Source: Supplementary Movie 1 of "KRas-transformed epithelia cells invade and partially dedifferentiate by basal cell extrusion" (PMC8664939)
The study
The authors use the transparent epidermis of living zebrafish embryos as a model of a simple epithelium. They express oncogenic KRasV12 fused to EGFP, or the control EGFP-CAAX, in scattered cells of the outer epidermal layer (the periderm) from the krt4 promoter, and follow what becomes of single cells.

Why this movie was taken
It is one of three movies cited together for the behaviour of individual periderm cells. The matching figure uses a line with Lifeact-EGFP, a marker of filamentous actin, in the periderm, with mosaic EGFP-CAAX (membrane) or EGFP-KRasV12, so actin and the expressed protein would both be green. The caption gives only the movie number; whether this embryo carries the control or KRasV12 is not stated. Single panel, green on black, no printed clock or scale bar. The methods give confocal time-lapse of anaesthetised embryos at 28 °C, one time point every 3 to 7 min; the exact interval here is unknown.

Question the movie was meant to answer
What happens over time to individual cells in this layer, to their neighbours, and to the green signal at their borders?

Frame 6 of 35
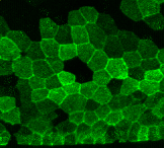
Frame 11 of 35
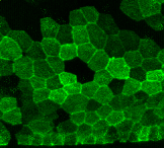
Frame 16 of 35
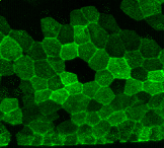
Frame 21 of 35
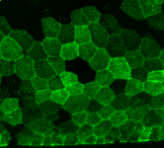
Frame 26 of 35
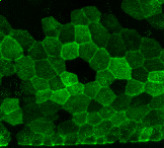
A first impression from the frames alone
Internal lines dissolve in place and leave two simple polygons. Frames: a straight line in one dim cell and a three-armed line in the other sharpen over about frames 5-15, then fade without drawing inward. At first the darker site looks like several compartments, a dark patch and a smaller dark corner piece. By about frame 22-26 it is one dark polygon sharing a single border with its neighbour. Established knowledge: extrusion usually pulls borders to a point, and that is not seen. Inference, competing readings: (a) faint overlapping or underlying cells leave the view; (b) a shed cell leaves a border imprint or remnant on the cell beneath, and it decays; (c) real junctions between small cells disassemble, so faces merge, as in fusion or failed separation after division; (d) focus moves off a second layer. Reading (c) would be unexpected in this tissue and is the least supported, but the notes did not consider it.

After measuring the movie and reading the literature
Faint lines inside two skin cells fade away
In one control zebrafish movie, faint lines that seem to divide two dim skin cells hold their place for many frames and then fade; in one of the two, the light budget fits loss of an extra faint signal better than small cells merging.

The cause cannot be settled here: there are no z-stacks, nuclei, junction label or mixing test. What holds is the observation, in 2 of 2 named cells at one site of one movie. The movie is the EGFP-CAAX control.

Two dim neighbouring periderm cells at first look like several compartments: a line crosses the left one and a three-armed figure sits in the right one. After drift correction the left line peaks near frame 8, lasts to about frame 19 and is gone by frame 27 without moving. Relative to neighbours it falls from 0.30 to zero and one arm of the Y from 0.35 to zero, while 6 of 6 nearby true borders persist. Nothing draws to a point, unlike the extrusions in Movies 2 and 3.

What vanished? In the right cell the final left edge already shows while the Y is bright, so the final polygon was there beforehand. If compartments had merged and shared their label, the dark patch should have ended at 25-49 grey levels, allowing for the full spread of decline in seven dim comparison regions. If extra light was lost, 17-34. It ended at 20.7. This favours loss of something lying above or below one ordinary cell, about 60% likely.

Several measurements cut against a neat story. The darkest neighbour, with no lines, lost as large a share of signal as the right cell, so the halving alone proves little. The left line fades about three frames before the Y, so one source is not shown. The left cell has no bright patch beside its line, and merging there is untestable. A labelled basal cell is possible because one krt4 reporter labels both layers (PMC6778804), but another did not overlap basal label (PMC3882266), and Supplementary Fig. 1a shows EGFP-CAAX mostly above basal nuclei. A surface remnant, a cortical fold or a depth change remain possible.

Fusion and failed division are known in the parent lineage at gastrula stage (PMC8034978); what is left as new is only this one fading pattern in later control skin. The source passages, Fig. 1 and Supplementary Figs. 1 and 3 do not show it. Three other movies gave no repeat, but none is a matched control. Interest is low unless original stacks show otherwise.

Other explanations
1. Compartments merge (fusion or failed division), about 12%. FOR: lines look like thin borders at frames 8-14; in the left cell the sides are similar in brightness, so mixing is untestable there. AGAINST: in the right cell conserved sharing misses the measured dark level and the final outline pre-exists. Merging with removal of label is not excluded.

2. Local focus or projection-depth change hiding a constant second layer, about 12%. FOR: sheet curves, no z-stack, and dim cells lose signal generally. AGAINST: 6 of 6 nearby borders persist, sharpness does not fall.

3. Internal actin or membrane fold, or a neighbour's overlap retracting, about 14%. FOR: Lifeact would label it; the left line has no area beside it; separate half-fall times fit two separate features. AGAINST: no clear moving edge; two adjacent cells lose theirs within about 3 frames.

4. Noise, drift or bleaching alone, about 2%.

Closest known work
Nearest: PMC8034978 (opened), Rab25 in the zebrafish surface epithelium. SAME: parent lineage; division furrows regress into binucleate cells, and non-sister fusions are counted in wild type and mutants (wild-type values not seen by me). DIFFERENT: gastrula, mainly mutant, nuclear label. LEFT AS NEW: only that one control movie at a later stage shows internal lines fading in place.

PMC6778804 (opened): krt4:DsRed labels both layers; stills and transcriptomics.

PMC3882266 (opened): krt4:lyn-EGFP not overlapping basal label in larvae.

PMC6975926 (opened): periderm and basal borders can overlap partly or not at all; fixed tissue.

PMC10958491 (abstract only): larval skin cells split without DNA replication, the opposite direction.

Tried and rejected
Signal halving as proof of loss: dropped, since the darkest neighbour fell as much. One shared source from simultaneous fading: weakened, half-fall at frames 21 and 24. Drift: corrected, positions fixed. Global focus: sharpness steady. Watershed areas: inconsistent, unused. Early/late warped map: registration-dependent; it puts the two tiles with most signal-loss pixels at the site but does not show the lost object's shape. Broad patch in the left cell: not supported. Movie 6 at high gain: no clear counterpart in four frames. Micrometre scale: not used, the bar gives oddly large cells.

